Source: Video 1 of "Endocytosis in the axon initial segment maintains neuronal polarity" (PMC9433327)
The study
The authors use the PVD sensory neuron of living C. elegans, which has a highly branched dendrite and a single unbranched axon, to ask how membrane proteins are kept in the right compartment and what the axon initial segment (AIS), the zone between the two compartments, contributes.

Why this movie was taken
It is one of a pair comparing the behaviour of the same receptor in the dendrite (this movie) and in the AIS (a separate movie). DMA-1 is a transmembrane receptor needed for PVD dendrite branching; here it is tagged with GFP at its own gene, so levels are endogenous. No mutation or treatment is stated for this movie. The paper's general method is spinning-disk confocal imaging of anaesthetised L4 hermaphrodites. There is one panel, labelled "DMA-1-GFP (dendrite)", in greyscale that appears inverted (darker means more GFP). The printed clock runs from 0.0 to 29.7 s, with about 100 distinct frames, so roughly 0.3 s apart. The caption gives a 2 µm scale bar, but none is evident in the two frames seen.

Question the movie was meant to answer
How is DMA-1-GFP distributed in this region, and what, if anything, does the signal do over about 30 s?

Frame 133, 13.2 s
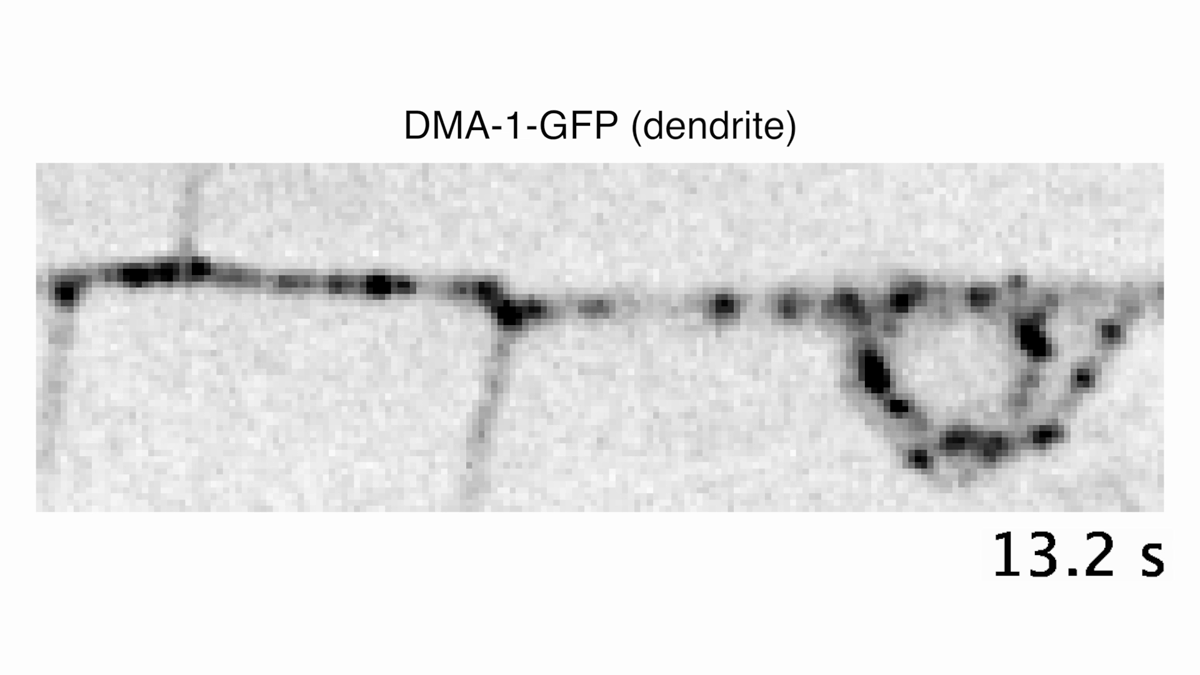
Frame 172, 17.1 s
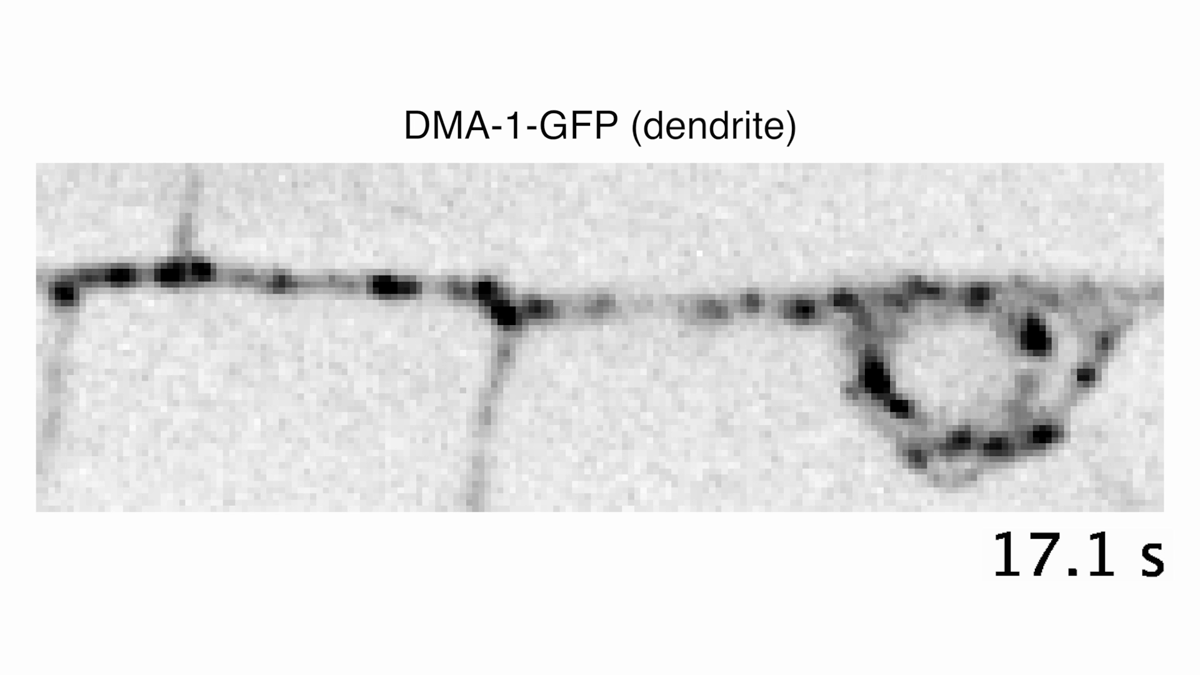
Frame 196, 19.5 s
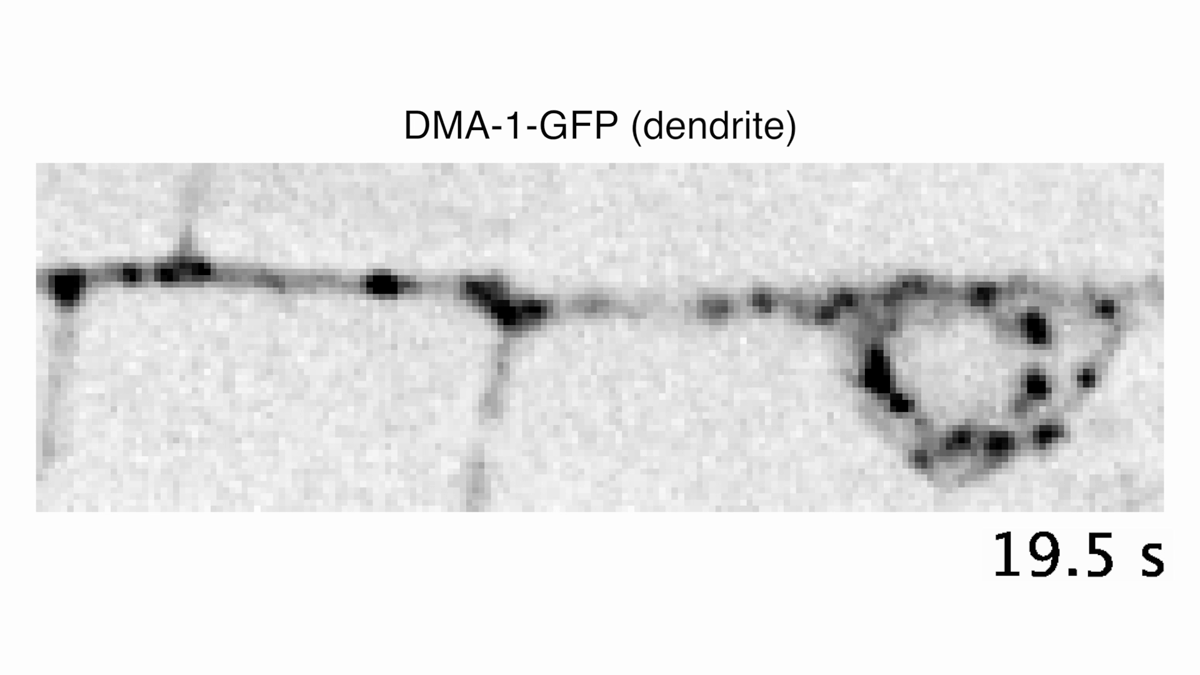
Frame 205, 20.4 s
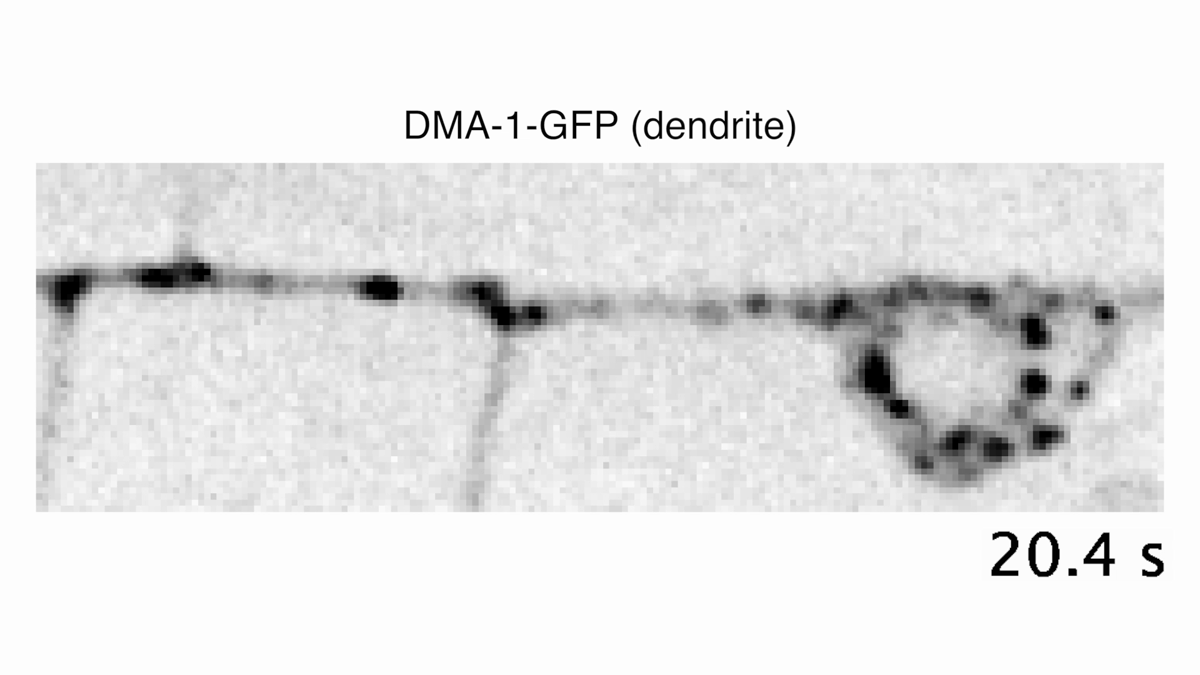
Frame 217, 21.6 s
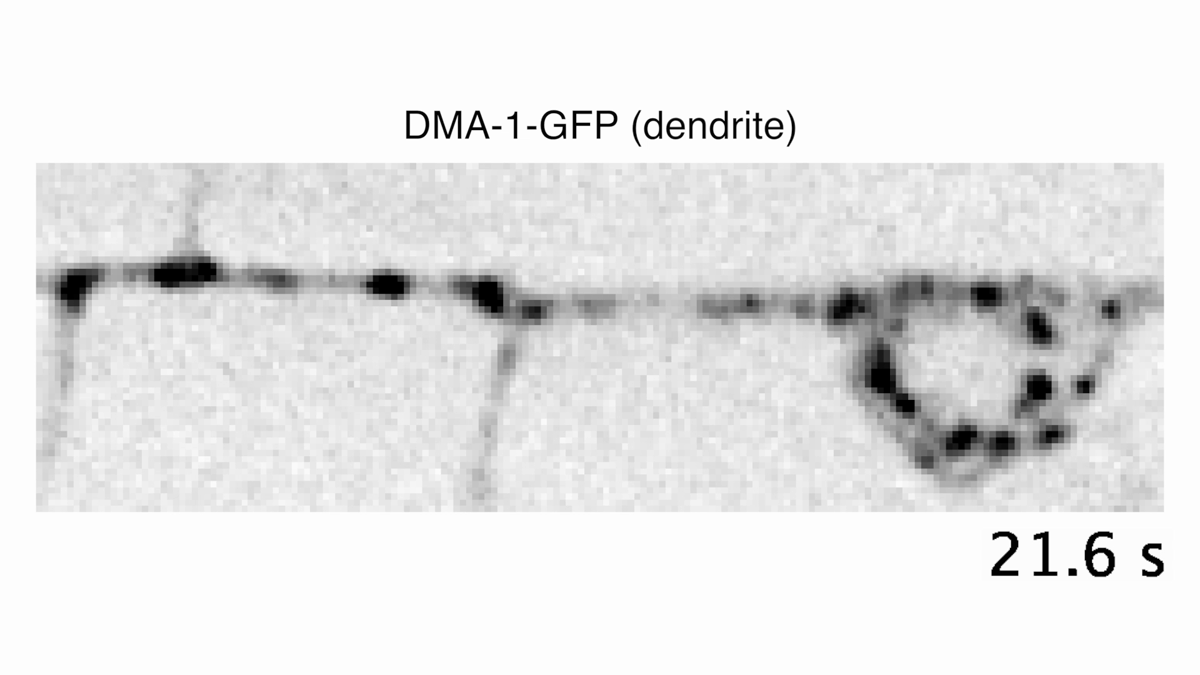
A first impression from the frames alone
Late in the movie cargo is held at both soma exits while the proximal dendrite empties. At 0-5 s the stretch from soma to first branch point carries several dense DMA-1 puncta. By 24-30 s it holds mostly weak, diffuse spots, apart from a brief regrouping near 27 s. Meanwhile a dense punctum forms at the dendrite mouth by about 21-22 s and stays to the end. On the other side a carrier waits near the corner from about 19.5 s to the end. Earlier carriers stopped at nearly the same corner site at about 3.6 s and just short of it at 10.8-17 s. Inference: each exit may have a site where carriers are held, such as a tether, a hand-over between soma and dendrite microtubule arrays, or a selective gate. The notes treat the corner stop and the dendrite-mouth regrouping separately. The AIS is the known barrier in this study, so a holding site at dendritic exits would be unexpected. Bleaching or focus change could exaggerate the emptying.

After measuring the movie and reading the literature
Dendrite "emptying" fits blur plus fading; pauses look ordinary
In one worm neuron filmed for 30 seconds, the dendrite beside the cell body grew dimmer and blurrier along its whole length, as a focus shift plus fading would give, and two receptor-carrying spots paused near one corner of the cell body, too few to show a special holding site.

Three needed tests could not be run: there is no z-stack or second channel to measure focus, too few carriers to test for preferred stops, and no microtubule label. Everything here comes from one neuron.

DMA-1 is the receptor that shapes the PVD dendrite. The first reader saw its puncta held at both edges of the cell body while the dendrite beside it emptied, and suggested a gate.

The dimming is real: the stretch from soma to first branch point ends at 0.64 of its start, against 0.84 farther out. But all nine of nine segments of that stretch also become wider, against two of thirteen farther left. The upward branch dims and broadens while the two lower ones brighten. Bleaching alone or cargo leaving alone would not do that; a slight roll or focal shift would. Fading plus the loss expected from the widening predicts a fall to 0.59-0.69; the median is 0.62. The cause remains an inference.

Some results oppose this. A part without a parked punctum lost signal before it widened and ends at 0.57; loss and widening do not correlate across segments. The ratio of whole stretch to bare part is alike at start and end (6.4, 6.7) but peaks at 7.9 between. The right neurite dims without widening, and the corner carrier does not fade. Local cargo movement therefore contributes.

The mouth gains no signal overall (0.95). A saturated spot is there early, weakens at 15-18 s and is compact again from about 21 s. One carrier leaves the mouth near 9 s, waits close by, and appears to return at 19-20 s, which is back-and-forth movement and not denied exit. Its identity through a few dim frames is inferred.

At the other corner two carriers make three stops. Signal from the first passes on after a few seconds; the second stops twice and stays to the end. The stops are about 0.5-0.7 µm apart, so a shared zone is possible but a fixed point is not shown.

Exits are not clearly special. Four sites besides the mouth are occupied at least 87% of the time, though three are branch points, so stopping linked to junctions remains open. The paper plots about 65% of dendritic events as stationary, and none of the five figures opened maps stops at the soma exit. Microtubule bundles along the PVD soma rim (PMC7904166) make a track switch plausible. What is left as new is the behaviour of three carriers in one cell.

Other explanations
1) Holding site or gate at each exit (about 7%). For: 2 of 2 carriers seen at the corner stopped within ~0.7 µm; the mouth is occupied almost throughout; most strong parking sites are at junctions. Against: signal of carrier 1 passed on after seconds; 1 carrier left the mouth at 9 s and apparently came back; the three stops are 0.5-0.7 µm apart; comparable parking also occurs at x 343 and on the diagonal edge.
2) Track hand-over or junction geometry (about 10%, overlaps rival 1). For: microtubule bundles run along the PVD soma rim into neurites (PMC7904166). Against: no microtubule label, 2 carriers, 1 neuron.
3) Net clearance of cargo from the proximal dendrite as the main cause (about 15%). For: early loss before widening, ratio rising to 7.9 at mid-movie, visible movement. Against: 9/9 bins widen, similar whole/bare ratio at start and end, opposite changes of branches.
4) Bleaching alone (<5%). Against: two branches brighten and nine bins widen.

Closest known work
Nearest: PMC9433327 (opened, the source): same reporter and neuron, stationary and moving dendritic puncta counted. Left as new: only the positions and durations of 2 carriers at one corner and 1 out-and-back carrier at the mouth, in one cell.
PMC7904166 (opened): PVD microtubule bundles along the soma rim into neurites, mitochondria moving on them; different cargo, no corner dwell in passages read.
PMC4669152 (opened): DMA-1::GFP puncta in PVD, most RAB-7 positive; opposite microtubule polarity in anterior and posterior dendrites; no soma-exit dwell in passages read.
PMC4814528 (opened): pre-axonal exclusion zone, a barrier on the axonal side, not at a dendritic exit.
PMC10035078, PMC5581344, PMC6669925 (abstracts only): bidirectional dendritic late endosomes; myosin-V stalling at the AIS; actin patches affecting dendritic lysosomes.

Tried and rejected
Drift: small, corrected. Repeated frames: triplicates only. Saturation: 1.2% of pixels falling to 0.5%, so early peaks are capped. Net accumulation at the mouth: rejected (0.95). Two separate late corner carriers: rejected, one carrier with two stops. Area-conserving blur as sole cause: rejected (predicts amplitude 67, observed 38). Parking "anywhere" in the dendrite: narrowed, because 3 of the 4 strongest sites outside the mouth are branch points. Test of preferred stop positions: not possible with 2 carriers. Literature searches for a dendrite-entry barrier: no direct match.

